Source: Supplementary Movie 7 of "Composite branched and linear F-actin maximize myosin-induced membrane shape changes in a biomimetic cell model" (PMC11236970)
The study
The authors build a minimal actin cortex from purified proteins inside giant liposomes (cell-free, no living cells). They vary whether the actin network is branched (nucleated by Arp2/3, activated by membrane-bound His-VCA), linear (nucleated by membrane-bound His-mDia1) or a mixture, then switch on myosin with light and compare the actin network and the membrane.

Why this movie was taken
It is an example of the mixed cortex (25 nM Arp2/3, 1.5 µM His-VCA, 25 nM mDia1, 0.1 µM profilin). Skeletal muscle myosin II is inside, held inactive by blebbistatin while actin assembled in the dark for more than 10 min; 405 nm light, given at every frame, inactivates the blebbistatin. The liposomes are slightly deflated. Panels, left to right: membrane (TopFluor lipid), actin (rhodamine-actin), overlay (membrane green, actin magenta). Spinning-disk confocal, focused on the mid-plane; one frame every 6 s, clock 00:00 to 03:00 (min:s). Scale bar 10 µm.

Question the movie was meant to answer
After light activation of myosin, do the actin distribution and the liposome outline change, and if so where and when?

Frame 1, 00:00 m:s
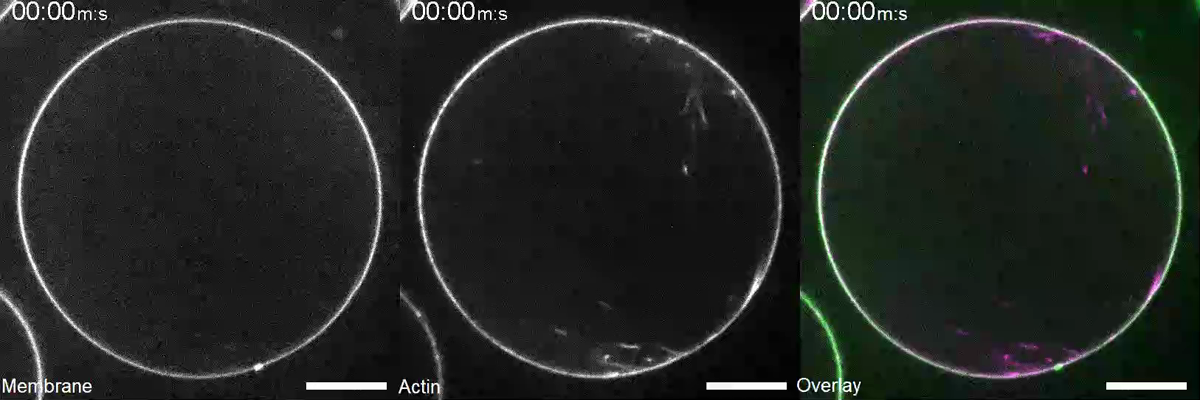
This liposome carries a stripped-down version of the cortex that lies under an animal cell's plasma membrane. Membrane-bound His-VCA activates Arp2/3 to grow branched actin, while membrane-bound His-mDia1, a formin, elongates unbranched filaments, with profilin supplying monomers. Both nucleators sit on the lipid, so actin should assemble there and stay attached through them. Muscle myosin II forms bipolar filaments that slide actin filaments past each other, but blebbistatin holds it in a weakly bound, non-contractile state. The 405 nm light inactivates the drug, so the experiment asks whether the released tension rearranges the actin, bends the membrane, or both; slight deflation gives the membrane spare area to deform.

At time zero the cortex is assembled and shows no sign of contraction. Actin lines the whole circumference of this roughly 45 µm liposome as a thin, nearly continuous shell coinciding with the membrane, and the outline is smooth and round, so no net force is visibly distorting it. The shell is not perfectly uniform: actin is thicker along one flank, and bundle-like strands and clumps lie inside the lumen near two opposite poles. These are probably mDia1-grown filaments gathered into bundles, perhaps by inactive myosin, though rhodamine-actin cannot distinguish branched from linear networks. Myosin itself is unlabelled, so its action must be inferred from actin movement.

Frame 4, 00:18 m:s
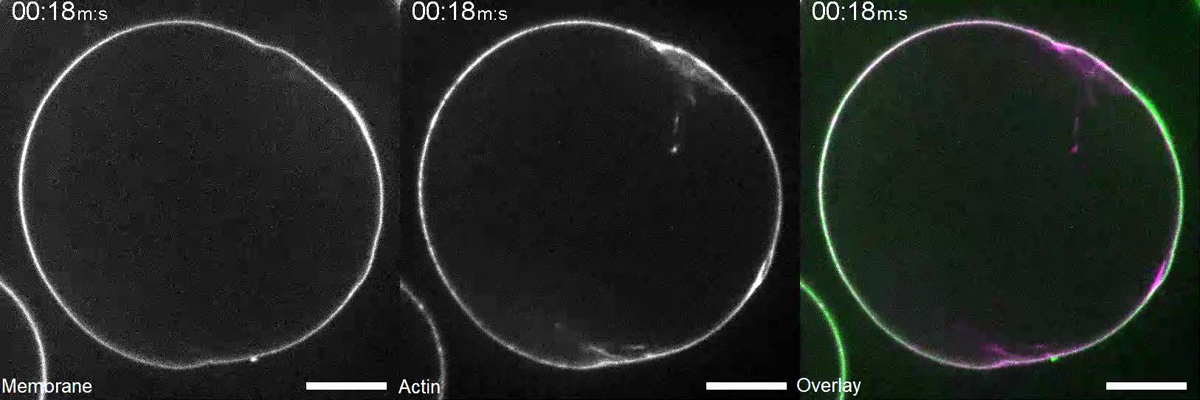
Contraction has begun, and its force reaches the membrane within seconds. The outline is still nearly smooth at 6 s. By 12 s it has a shallow kink beside the actin-rich upper pole, and the lower pole and thickened flank are flattening. By 18 s all three are clearer, and the upper pole is indented by about 1.7 µm. These deformations coincide with the pre-existing actin accumulations, so the network is probably pulling inward through its membrane-bound nucleators, with deflation supplying spare membrane area.

Actin condenses at the same time. The loose strands at the upper pole gather into a dense, fan-shaped patch against the membrane, most abruptly between 12 and 18 s, and the tip of the hanging bundle draws about 2-3 µm toward it. The lower clump also compacts toward the membrane. This speed favours myosin sliding existing filaments over new assembly. Beside the upper patch the balance shifts toward membrane signal, but the cortex there has not lost actin: its signal is unchanged or slightly higher, while the lipid brightens by about a fifth. Membrane is therefore probably tilting or gathering there as the neighbouring patch pulls in.

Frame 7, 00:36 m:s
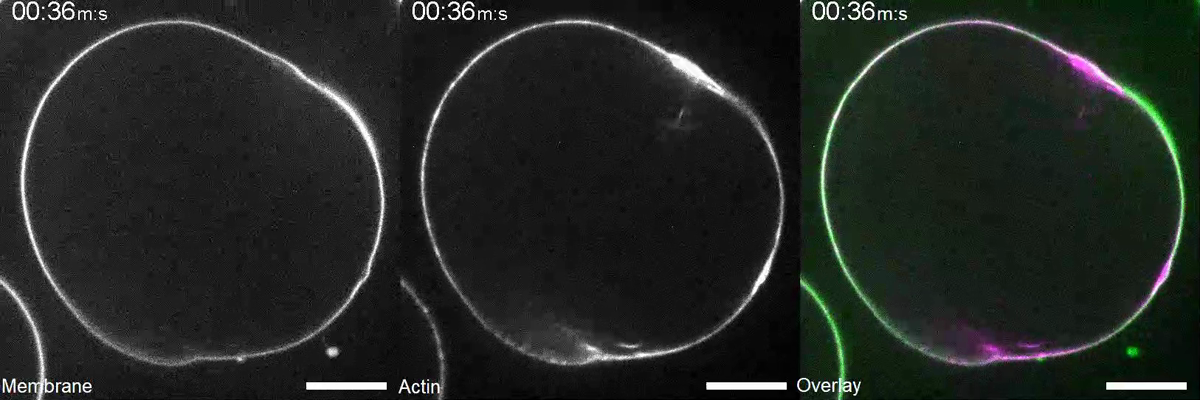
Contraction continues, and the cortex gathers into separate foci instead of tightening evenly. The upper patch shortens along the membrane from about 12 to 9 µm and becomes a dense lens, with most of the compaction done by 30 s. It also pulls on its surroundings: actin marks on the shell next to it slide about 2.5 µm toward the patch, while marks farther round move less than 1 µm, so the connected cortex between them is being stretched. The hanging bundle shortens and fades; some is probably reeled into the patch, but a faint piece visible at 36 s suggests part of it has only left the focal plane.

The membrane yields with the actin. Under the patch the early kink spreads into a flat, slightly concave stretch, now about 2.2 µm inside a circular outline, and the neighbouring membrane bulges outward. The mid-plane section has lost about 5% of its area since the start, so some of the displaced volume has probably moved above or below this plane. The flank patch keeps a small kink and the lower pole a shallow notch, where hazy actin spreads inward, perhaps from cortex tilted into view.

The bulge is lipid-rich because its lipid signal keeps rising, while its actin stays close to the starting level. Tilted or folded membrane therefore explains it better than loss of actin to the patch, and no tear is evident.

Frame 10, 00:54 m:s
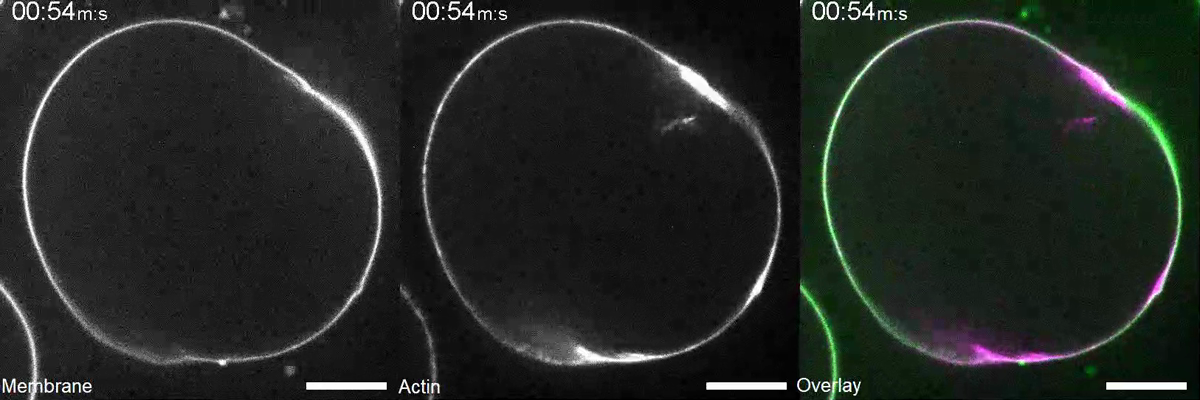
The upper focus has stopped compacting, while the lower one still gathers actin. The upper patch stays about 9 µm long, pressed against its flattened membrane, with the lipid-rich bulge beside it. Myosin there is probably now pulling against a crosslinked, compacted network and the membrane's resistance, or has little loose actin left within reach.

At the lower pole a short strand lying just inside the membrane at 36 s merges into the cortex, and by 54 s actin forms a dense, bright streak beside the notch. In-plane actin there keeps rising as the haze next to it strengthens. The flank patch keeps its small kink, now slightly sharper.

The liposome also begins to turn. Actin marks on the quiet shell, all three foci and a lipid speck on the outer face of the lower membrane shift together by about 1-2 µm along the outline, the flank patch moving toward the lower pole. Because the outer speck moves too, membrane and cortex probably turn as one.

The detached piece below the upper patch dims at 42 s, then reappears by 48 s as a longer strand lying at a different angle. This supports the earlier suspicion that part of the bundle left the focal plane rather than being reeled in; it is probably swinging or drifting, since no link to the patch is visible.

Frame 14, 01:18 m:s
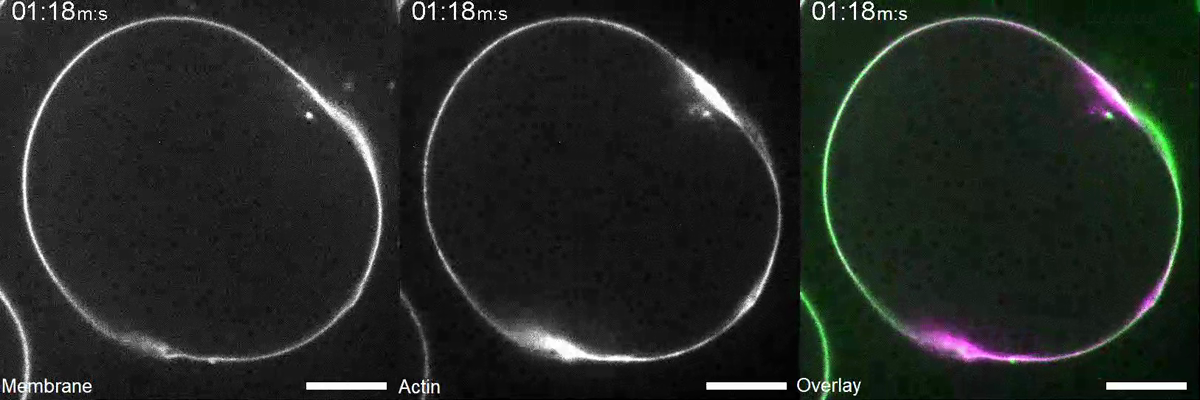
The lower focus is now the most active site of contraction, while the upper one holds. Over these 24 s the lower pole's actin haze condenses steadily into a dense lens against the membrane. Its brightest part shifts about 3-4 µm from the old streak toward the haze, and the streak remains as a thinner tail. About 2 µm of this shift is shared by the rest of the liposome, which keeps turning in the same sense: quiet shell, upper focus, flank patch and outer lipid speck all move along together. The remainder is probably myosin compacting loosely attached network into the focus. Lipid haze thickens beside the notch from about 66 s, and between 72 and 78 s the membrane there flattens inward, so the pull still deforms it. The upper indentation is deepest in this interval, at about 2.5 µm.

The free bundle moves closer to the upper patch and by 78 s nearly touches it through hazy actin. This favours an unseen actin tether reeling it in over my earlier idea of simple drift. A lipid-positive speck, probably a small vesicle or aggregate, travels at its end.

The flank patch dims and its kink softens while the liposome turns, so movement out of the focal plane may explain this as well as local relaxation or slippage.

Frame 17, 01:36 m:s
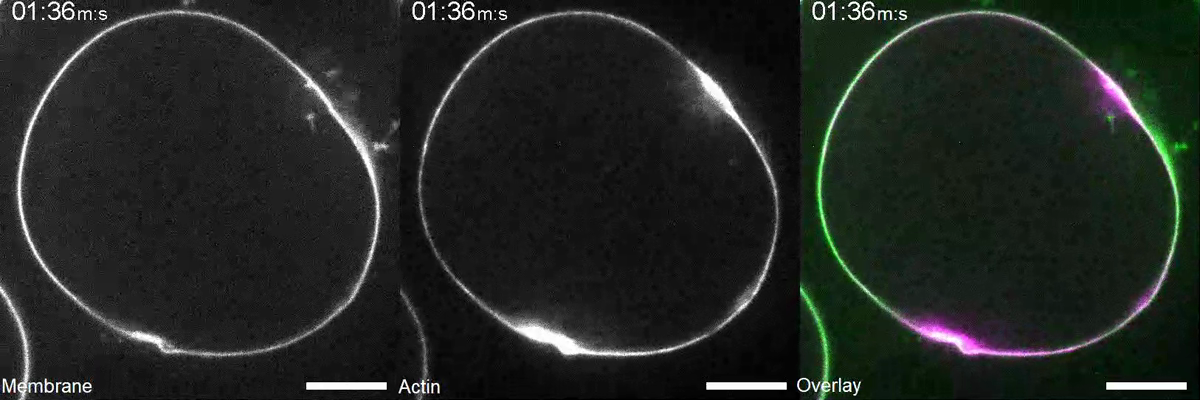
The lower focus finishes collapsing, keeps the membrane folded and draws the neighbouring shell toward it. Most of its remaining haze condenses between 78 and 84 s into a dense actin lens joined to the old streak. On the side away from the flank, an actin-dense stretch of shell slides roughly 4-5 µm along the membrane toward the lens by 96 s. The rest of the liposome meanwhile turns about 1.5 µm the opposite way along that arc, so this is cortical actin flow and not rotation. Myosin in the focus is probably reeling in connected cortex, and the shell behind the moving stretch grows dimmer. The membrane sharpens from a shallow notch into a step-like kink, with a bright lipid streak under the actin, as expected if the shrinking, anchored network buckles or folds spare membrane.

The free bundle is no longer distinct from the upper focus's haze by 84 s, which supports reeling in. Its lipid speck stays nearby and dims by 96 s. The adjoining bulge narrows in both lipid and actin, so its earlier breadth was probably partly tilted or folded membrane, and the concave stretch there begins to flatten. Lipid specks become more evident outside this region; they could be shed membrane or outside material. The shell stays continuous. The flank patch keeps fading and its kink softens as the turning continues.

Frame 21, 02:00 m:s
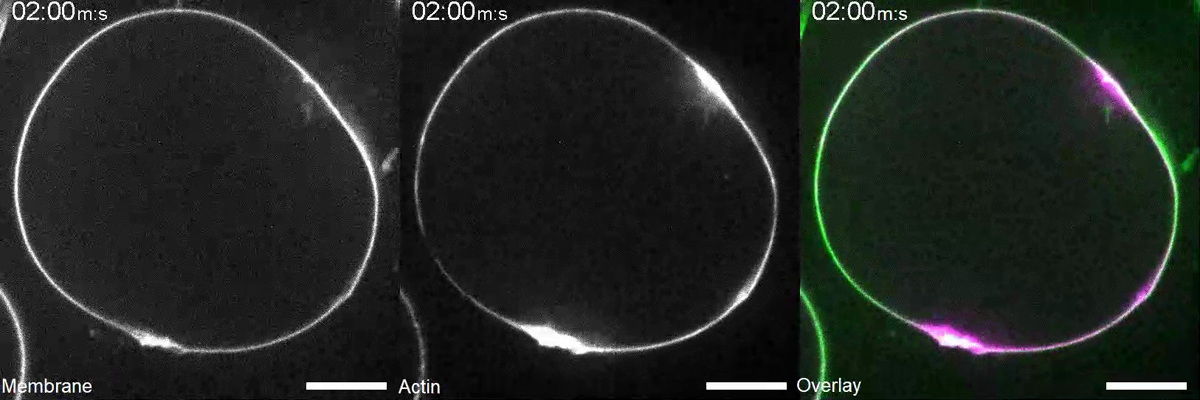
The actin shell gives way between the far flank and the lower focus. Until 114 s it is continuous there, though it grows thinner and dimmer, and the dense stretch that was flowing toward the lower focus fades as it nears it. At 120 s a gap about 3 µm wide has opened behind it, with actin down to background, while the lipid remains unbroken at the same place. This is therefore a break in the cortex and not in the membrane. Flow into the focus on one side and a shell that did not follow on the other probably stretched this actin-poor piece until it ruptured or came off its lipid-bound nucleators. In other contractile liposomes, both rupture and detachment of the cortex occur, depending on network connectivity and membrane coupling [PMC12139798]; local disassembly also remains possible.

The step-like kink at the lower focus softens into a flatter contour between 108 and 114 s. This comes before the gap is visible, so the open break did not cause it, although earlier thinning could have. The lipid streak persists. The upper focus holds its actin while the membrane beside it becomes flat instead of concave.

The turning stops and reverses between 114 and 120 s: all three foci shift slightly back together. The flank patch brightens and its kink becomes distinct again, so the earlier fading was not lasting relaxation; return into focus or renewed pulling could explain this.

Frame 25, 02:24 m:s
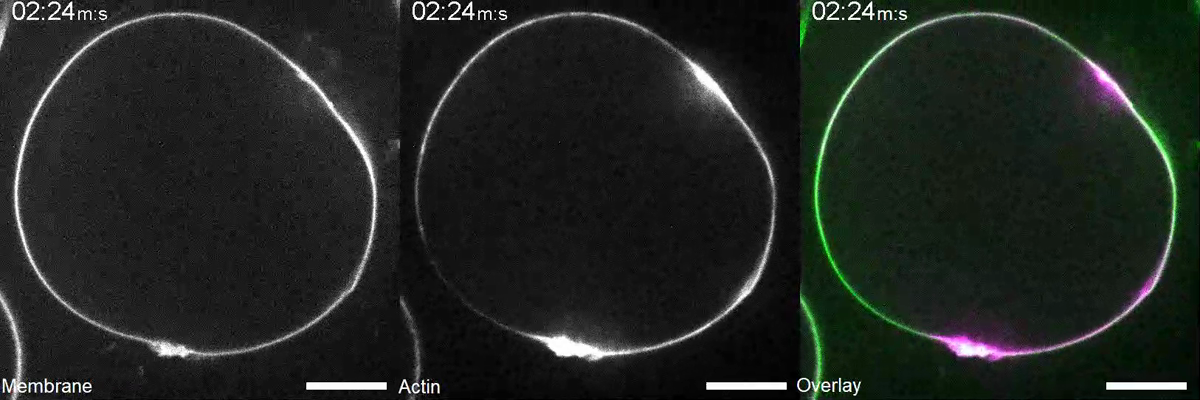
The break grows as the lower actin focus pulls away along the membrane, toward the better-connected side. The actin-free arc widens from about 3 µm at 120 s to about 10 µm by 138-144 s. Its far edge stays nearly fixed, while the thin cortex between the original gap and the focus fades to a faint, patchy line. This stretch was probably drawn out or drained into the focus, with some actin perhaps detaching or disassembling; there is no sudden snap-back of the cut edges. The lipid there remains continuous.

The focus moves about 2.5 µm around the liposome, most clearly between 138 and 144 s. The upper focus, flank patch and quiet shell turn the same way by only about 0.5-1 µm, so most of the movement is the focus's own. Myosin tension is probably now unbalanced: the intact actin pulls harder than the depleted arc behind. The bright lipid streak travels with the focus, so the actin still grips or carries the folded membrane.

Haze spreads inward above the lower focus, perhaps from network coming into view. The lipid speck at the upper focus disappears, while the focus itself mostly holds.

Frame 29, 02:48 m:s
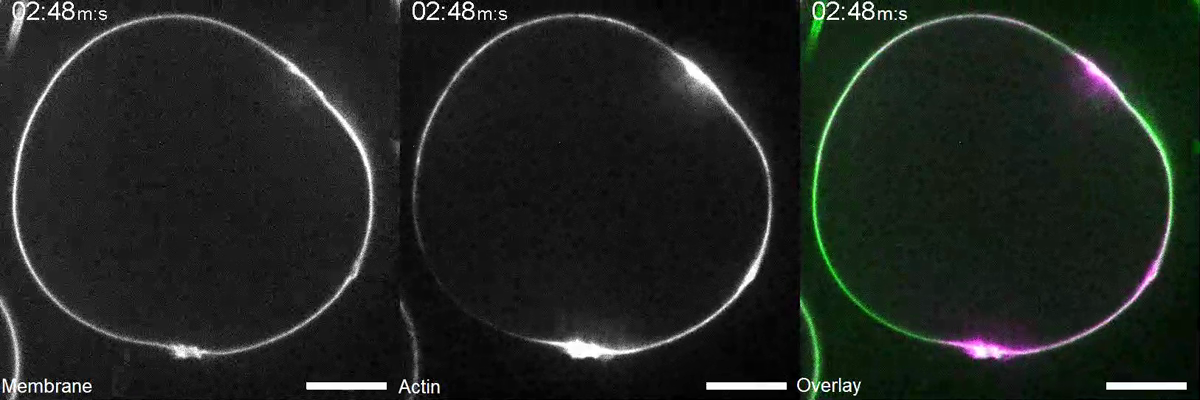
The contracted cortex mostly holds its pattern while the liposome turns back and the depleted arc spreads. The quiet shell, upper focus and flank patch turn together by roughly 1.5-2 µm, whereas the lower focus moves about 2.4 µm in the same sense. Whole-liposome rotation therefore explains most of its motion now, and the remaining 0.5-1 µm is probably continued sliding toward the better-connected side.

The flank patch becomes a shorter, brighter wedge and its membrane kink sharpens, mainly from 156 s. It has by now turned back to the place where it last looked like this, at about 60 s, and it dimmed while turned away. Moving out of and back into the focal plane is therefore a simpler explanation than relaxation followed by renewed myosin pulling. The lower focus settles into a flatter lens with a thin actin tail toward the depleted arc. Its lipid streak travels with it and shortens slightly, so actin and folded membrane remain coupled.

The arc without detectable actin lengthens from about 10 to 15 µm, without visible regrowth, while its lipid remains continuous and smooth. Membrane deformation thus stays concentrated where actin has gathered, though the upper indentation is now shallower.

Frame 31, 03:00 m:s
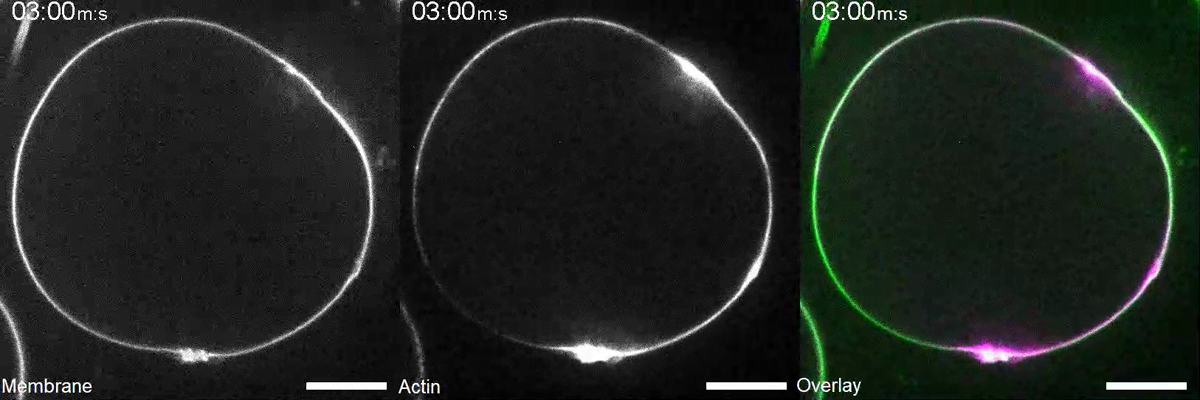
The contracted cortex has reached a near-steady state, with its three foci persisting and no new site of collapse or visible regrowth. The lower focus moves about 1 µm further, and the upper focus, flank patch and quiet shell turn the same way by roughly 0.5-1 µm once the liposome's slight drift is allowed for, so turning of the whole liposome remains likely. The flank kink softens slightly, which is too small a change to show relaxation.

The membrane stays flattened under the upper focus, but its indentation has eased from a maximum of about 2.5 µm at 72 s to 1.5 µm, so the outline has partly rounded up. At the lower focus the bright lipid streak persists, and a small rounded actin pocket still lies along its outer side, supporting folded or budded membrane coupled to actin. The arc beside it remains free of detectable actin over about 14 µm, yet lipid-continuous. The quiet shell elsewhere keeps roughly 70% of its starting signal, a modest loss that stretching and bleaching could explain.

Overall, actin and outline changed within 12-18 s of activation, at pre-existing actin accumulations. Myosin probably compacted this mixed network into several membrane-attached foci and drew in connected shell until it parted beside the lower one. Friction, crosslinks and membrane resistance may have prevented their merging, though one mid-plane cannot exclude connections elsewhere.

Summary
This cell-free liposome carries a cortex of Arp2/3-branched and mDia1-nucleated actin, held to the lipid by its nucleators. Light inactivates blebbistatin, letting myosin II filaments pull on actin, and slight deflation gives the membrane area to yield. At 00:00 actin forms a nearly continuous shell under a round membrane, with extra strands near two poles and thickening on one flank. By 00:12-00:18 actin condenses and the membrane flattens or kinks at these sites. The upper focus compacts by about 00:36, stretching the shell beside it. The lower one collapses later, by about 01:24-01:36, into a dense lens over a step-like membrane kink with bright lipid, while neighbouring shell actin flows several micrometres toward it. At 02:00 the thinned cortex on that side opens a 3 µm gap, which widens to about 14 µm by 03:00 over continuous lipid. The whole liposome turns by about 6-7 µm of arc until 01:54, then partly back. Myosin probably gathered connected actin until crosslinking, membrane resistance or lack of loose network stalled it.

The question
Yes, both change. Actin redistributes from a shell with loose strands into three membrane-attached foci, and the outline deforms at the same places: flattened at the upper focus, kinked at the flank, and notched then folded at the lower pole. Changes start by 00:12-00:18 and are plain at 00:36; indentation is deepest, about 2.5 µm at the upper pole, near 01:12 and partly eases later. The mid-plane section loses about 5% of its area by 00:36 and about 7% by the end. The lower collapse is complete by 01:36, and the actin-free arc grows from 02:00 to 03:00. The movie answers where and when clearly for this mid-plane, but why only partly, since myosin is unlabelled. In the paper's myosin-concentration movie, the liposome that appears to be myosin-free keeps even actin under the same light, which supports myosin as the cause. In its example movies the Arp2/3-only liposome stays round and evenly coated, and the mDia1-only one gathers actin while its outline stays round, but single examples cannot show how general this is.

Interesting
1. Bright lipid builds up at the lower focus and moves with it (01:24-03:00). Contracting actin may fold or bud spare membrane. A lipid spot near this pole at 00:00 stays separate from the streak as it forms, so it is probably not the seed. Moderately sure of the coupling, unsure of the shape. Fast z-stacks and varied deflation would test it.

2. The cortex beside the lower focus flows into it, breaks and shows no visible regrowth for a minute. The flow (01:12-01:42) favours drainage and stretching as the start; detachment or disassembly may finish it, and free actin may be exhausted. Shell elsewhere keeps about 70% of its signal, so uniform bleaching cannot explain the gap. Photobleached marks and labelled nucleators would separate flow, detachment and disassembly.

3. The foci form where actin was already dense, contract at different times and do not merge. Local network density or connectivity may set where and when collapse occurs. This is a guess from three sites; labelled myosin, patterned activation and varied Arp2/3:mDia1 ratios would test it.

